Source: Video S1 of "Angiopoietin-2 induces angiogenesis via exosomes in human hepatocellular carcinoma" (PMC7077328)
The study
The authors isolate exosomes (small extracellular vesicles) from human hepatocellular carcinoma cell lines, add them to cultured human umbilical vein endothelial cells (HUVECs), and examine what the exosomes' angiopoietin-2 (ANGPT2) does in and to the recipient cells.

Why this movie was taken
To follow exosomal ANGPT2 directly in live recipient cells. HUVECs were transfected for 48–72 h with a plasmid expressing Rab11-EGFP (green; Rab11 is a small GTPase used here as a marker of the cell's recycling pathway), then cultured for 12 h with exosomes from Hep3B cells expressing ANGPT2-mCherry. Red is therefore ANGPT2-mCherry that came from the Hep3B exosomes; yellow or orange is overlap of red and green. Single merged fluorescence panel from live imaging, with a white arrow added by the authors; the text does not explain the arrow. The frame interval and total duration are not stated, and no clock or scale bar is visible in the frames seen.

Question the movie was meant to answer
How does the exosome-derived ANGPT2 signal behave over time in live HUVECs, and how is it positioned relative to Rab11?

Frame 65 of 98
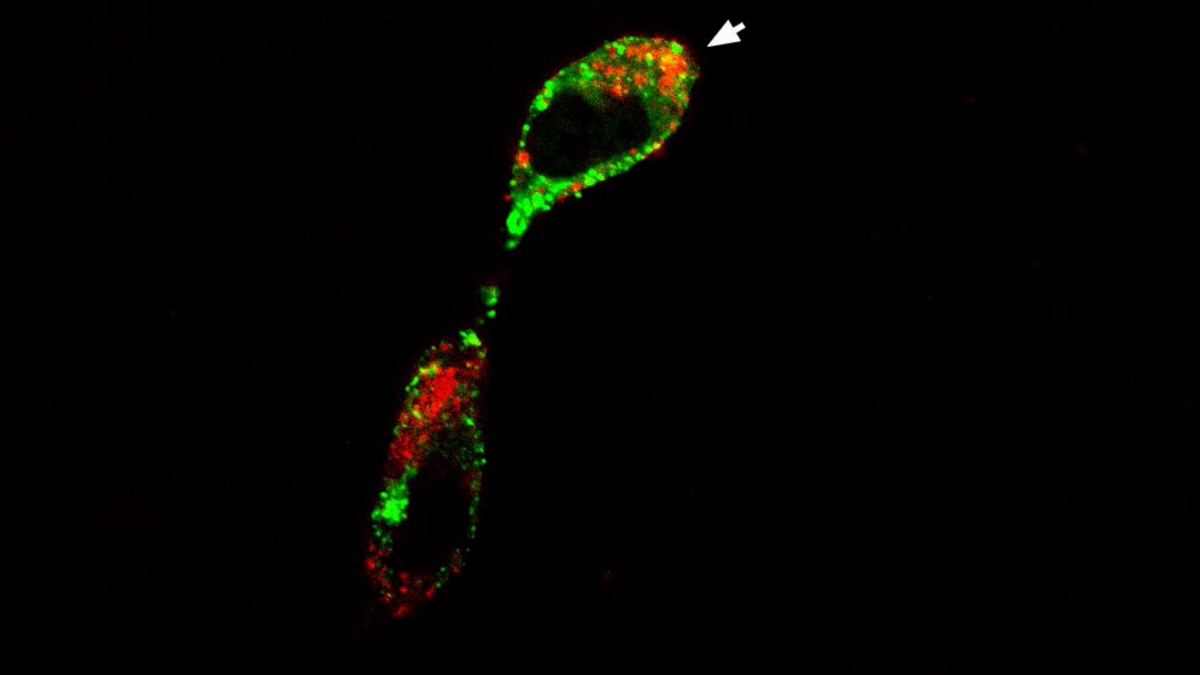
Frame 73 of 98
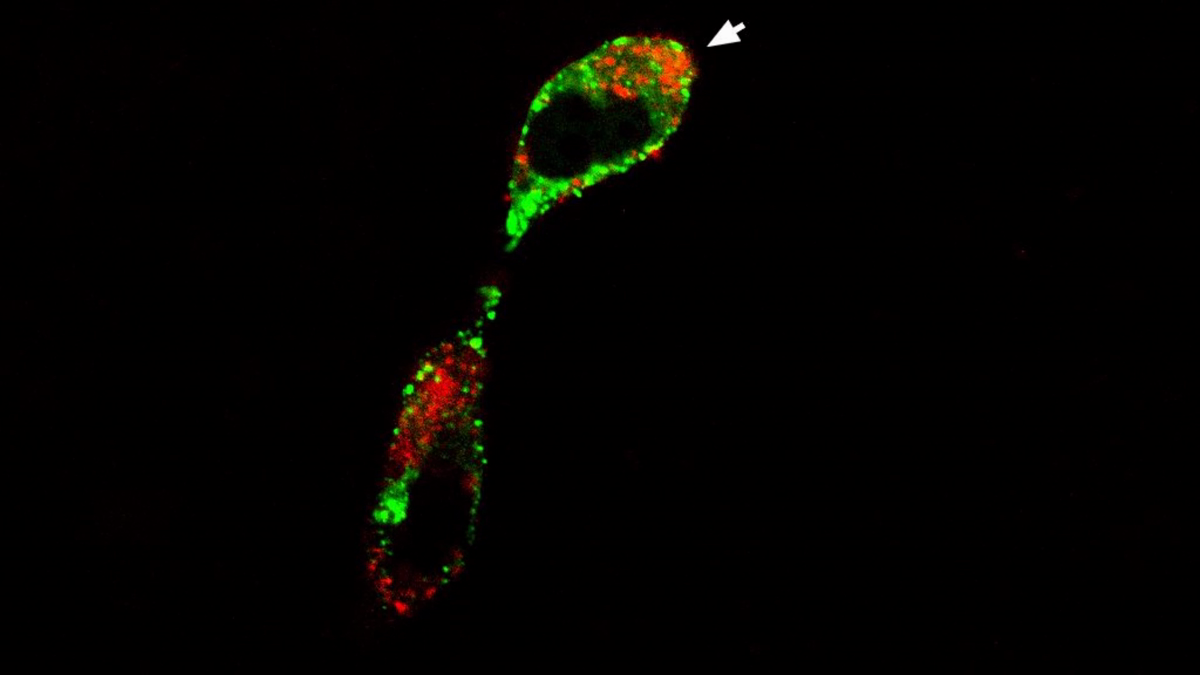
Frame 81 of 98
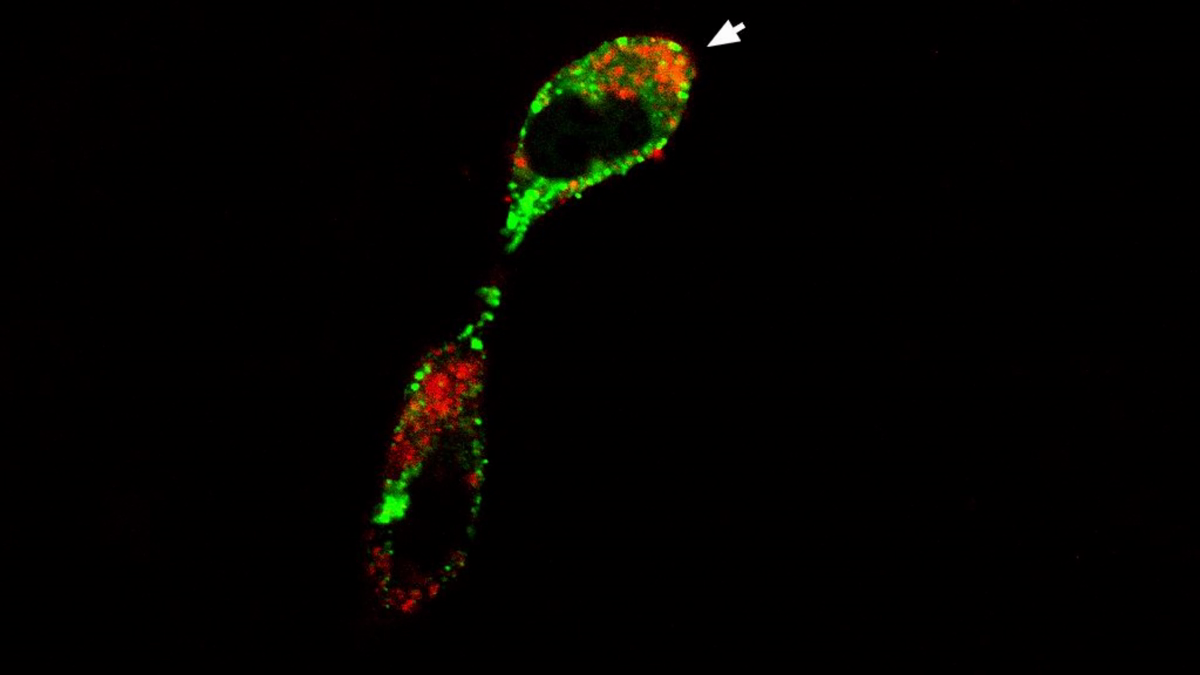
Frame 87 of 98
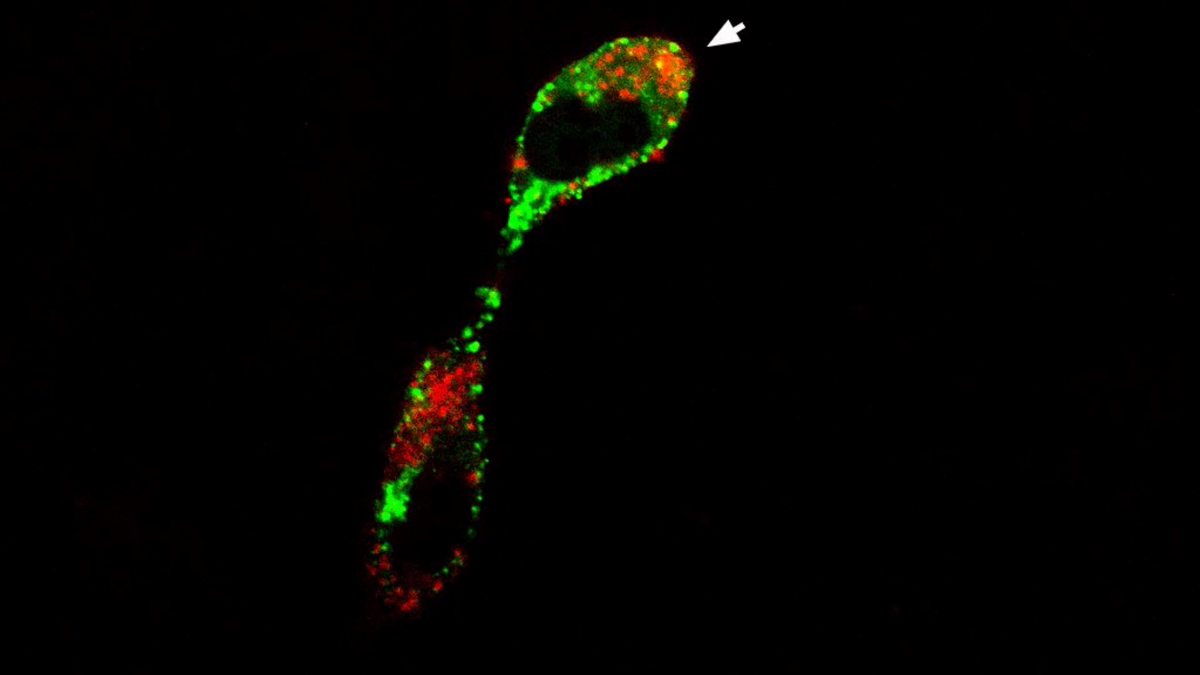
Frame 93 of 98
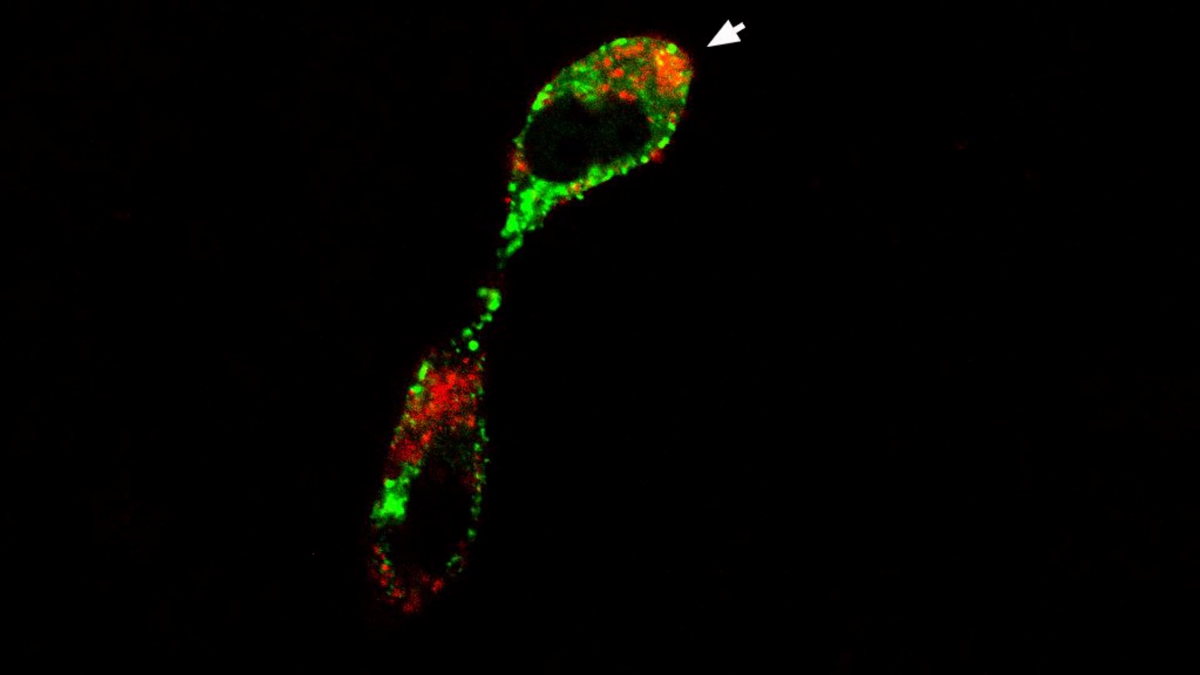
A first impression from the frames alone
A Rab11-poor ANGPT2 body appears outside the Rab11 row, beside a formerly mixed punctum, and stays. The frames show a punctum carrying both markers at this site (about 37-65). A dim ANGPT2 fringe then appears (65), followed by a distinct ANGPT2 body (67-98), while the adjacent Rab11 vesicles come to look cargo-free. It brightens while ANGPT2 falls in the cell as a whole, so bleaching cannot explain it. Rab11 endosomes are known to deliver cargo to the plasma membrane. Surface delivery followed by retention is therefore possible, for example as vesicles or matrix-bound ANGPT2 rather than freely diffusing protein. A bulging endosome, an exosome sticking from outside, or a body coming into focus fit equally well.

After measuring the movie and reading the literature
Red ANGPT2 spot brightens beside the Rab11 row
In one place on one blood-vessel cell, a spot of tumour-derived angiopoietin-2 about one micrometre wide brightens just outside a row of recycling vesicles and lasts to the end of the movie, but a faint version was there from the start and nothing shows whether it is outside the cell or merely came into focus.

The tests that would decide this finding cannot be run: there is no z-stack, membrane label, surface stain or Rab11 depletion. And it is one event, in 1 of 3 cells.

HUVECs that have taken up tumour exosomes carrying ANGPT2-mCherry hold Rab11 vesicles in a row beneath the cell edge. The first reader saw a red body with little Rab11 turn up outside that row and suggested surface delivery with retention.

The brightening is real. The file is 49 images shown twice, about 6 s apart by the supplement. Red just outside the row is about 22 until frame 63, doubles by 67 and reaches about 100 by 79, while red elsewhere in the cell slowly falls. Channels register to a pixel. Scanning 120 measurable edge sectors gave four flags; by eye only this one is a compact body that newly brightens.

The story around it is weaker. A dim fringe lies at the spot in frame 1, and 25 of 63 sectors of this cell have one. The adjacent row loses two thirds of its red after frame 73, which looks like transfer, but row red halves in 11 of 63 sectors. The onset at 65-67 is not matched by any loss inside. "Outside" means 0.1-0.3 um beyond the Rab11 edge, and the authors' own still shows a red rim beyond Rab11 around the upper margin, so the membrane may be further out. The body also fades after its peak.

I prefer a body already at the margin coming into focus (45%): the spot narrows as it brightens, local green rises too, and the cell is changing shape. Against this, no focus index jumps. Outward movement of a compartment is next (35%), with surface delivery and retention about 12%: total local red is nearly constant over frames 67-77 while the outside share grows. An exosome clump on the surface is 15%; a compact red spot sits outside the row elsewhere on this cell from frame 1.

Video S2 shows red-only bodies at the edge from its first frame, with no onset.

The paper claims release of Rab11-associated ANGPT2, supports it by blot, and prints this body unmarked. Exosome deposits that stay put and return of taken-up cargo to the surface are known. What is left is one unremarked brightening whose cause is untested.

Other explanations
1. An ANGPT2 compartment moves outward by a few tenths of a micrometre, as a bulging endosome or by delivery to the surface (about 35%; true surface delivery with retention about 12%). For: over frames 67-77 red within 15 px stays 36-39k while the outside part goes 16.1k -> 18.7k and the inside part 21.9k -> 18.5k. Against: the onset itself is not paid for inside; loss of row red is not specific; no flash or spreading cloud; Fig S2A shows a red rim beyond Rab11 around the upper margin, so the membrane may lie further out.
2. Exosome clump on the outside, shifting or arriving (about 15%). For: no wash before imaging is described for this movie in the passages read; red specks lie outside cells in Fig 3b; a compact red spot sits outside the Rab11 row on the left edge of the same cell from frame 1 to 97. Against: nothing is seen approaching.
3. Pure display artefact (channel shift, bleed-through, compression): about 5%. Channels register within 1 px. 
4. Bleaching: rejected for the red rise; green does not fall overall.

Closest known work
Nearest opened: PMC7077328 (source, opened): claims Rab11-linked release of exosomal ANGPT2, same movie; does not describe a body that stays.
PMC7190671 (opened, passages): pH-sensitive CD63 shows secreted exosomes remaining as extracellular puncta and trails, and exosome uptake. Same: vesicle material stays put after secretion. Differs: the cells' own exosomes, cancer cells, no re-release of taken-up cargo shown in the passages read, no Rab11/ANGPT2.
PMC6907227 (opened, passages): EV cargo ABCB1 returns to the recipient plasma membrane, linked to lower Rab5. Differs: membrane transporter, tumour cells, no single live event in the passages read.
PMC4571095 (abstract in search only): Rab11 in recycling-vesicle formation and tethering at the plasma membrane. Same route, other cargo.
PMC7429491 (abstract only): exosomes formed in Rab11-positive endosomes.
PMC5928189 (abstract only): HUVEC uptake of liver-cancer exosomes.
Left as new: only an unremarked brightening of one edge spot, cause undecided.

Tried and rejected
Transfer from the row as proof of delivery: withdrawn after the sector scan, since 11 of 63 sectors halve their row red. Fringe as a pre-marked site: withdrawn, 25 of 63 sectors have one. Four automatic onset flags checked: one compact onset, two false, one diffuse. Gaussian fit before frame 67: unusable, centre pinned at the fit bound. Box peak search: jumps between puncta. Edge-blob scan: body found only for frames 77-95, so no onset rate from it. First ring scan of S2: outline failed; the polar scan of a check covers only 33 of 72 S2 sectors and 24 of 72 in the lower cell, so a miss there means little. Bleaching and channel shift: rejected.

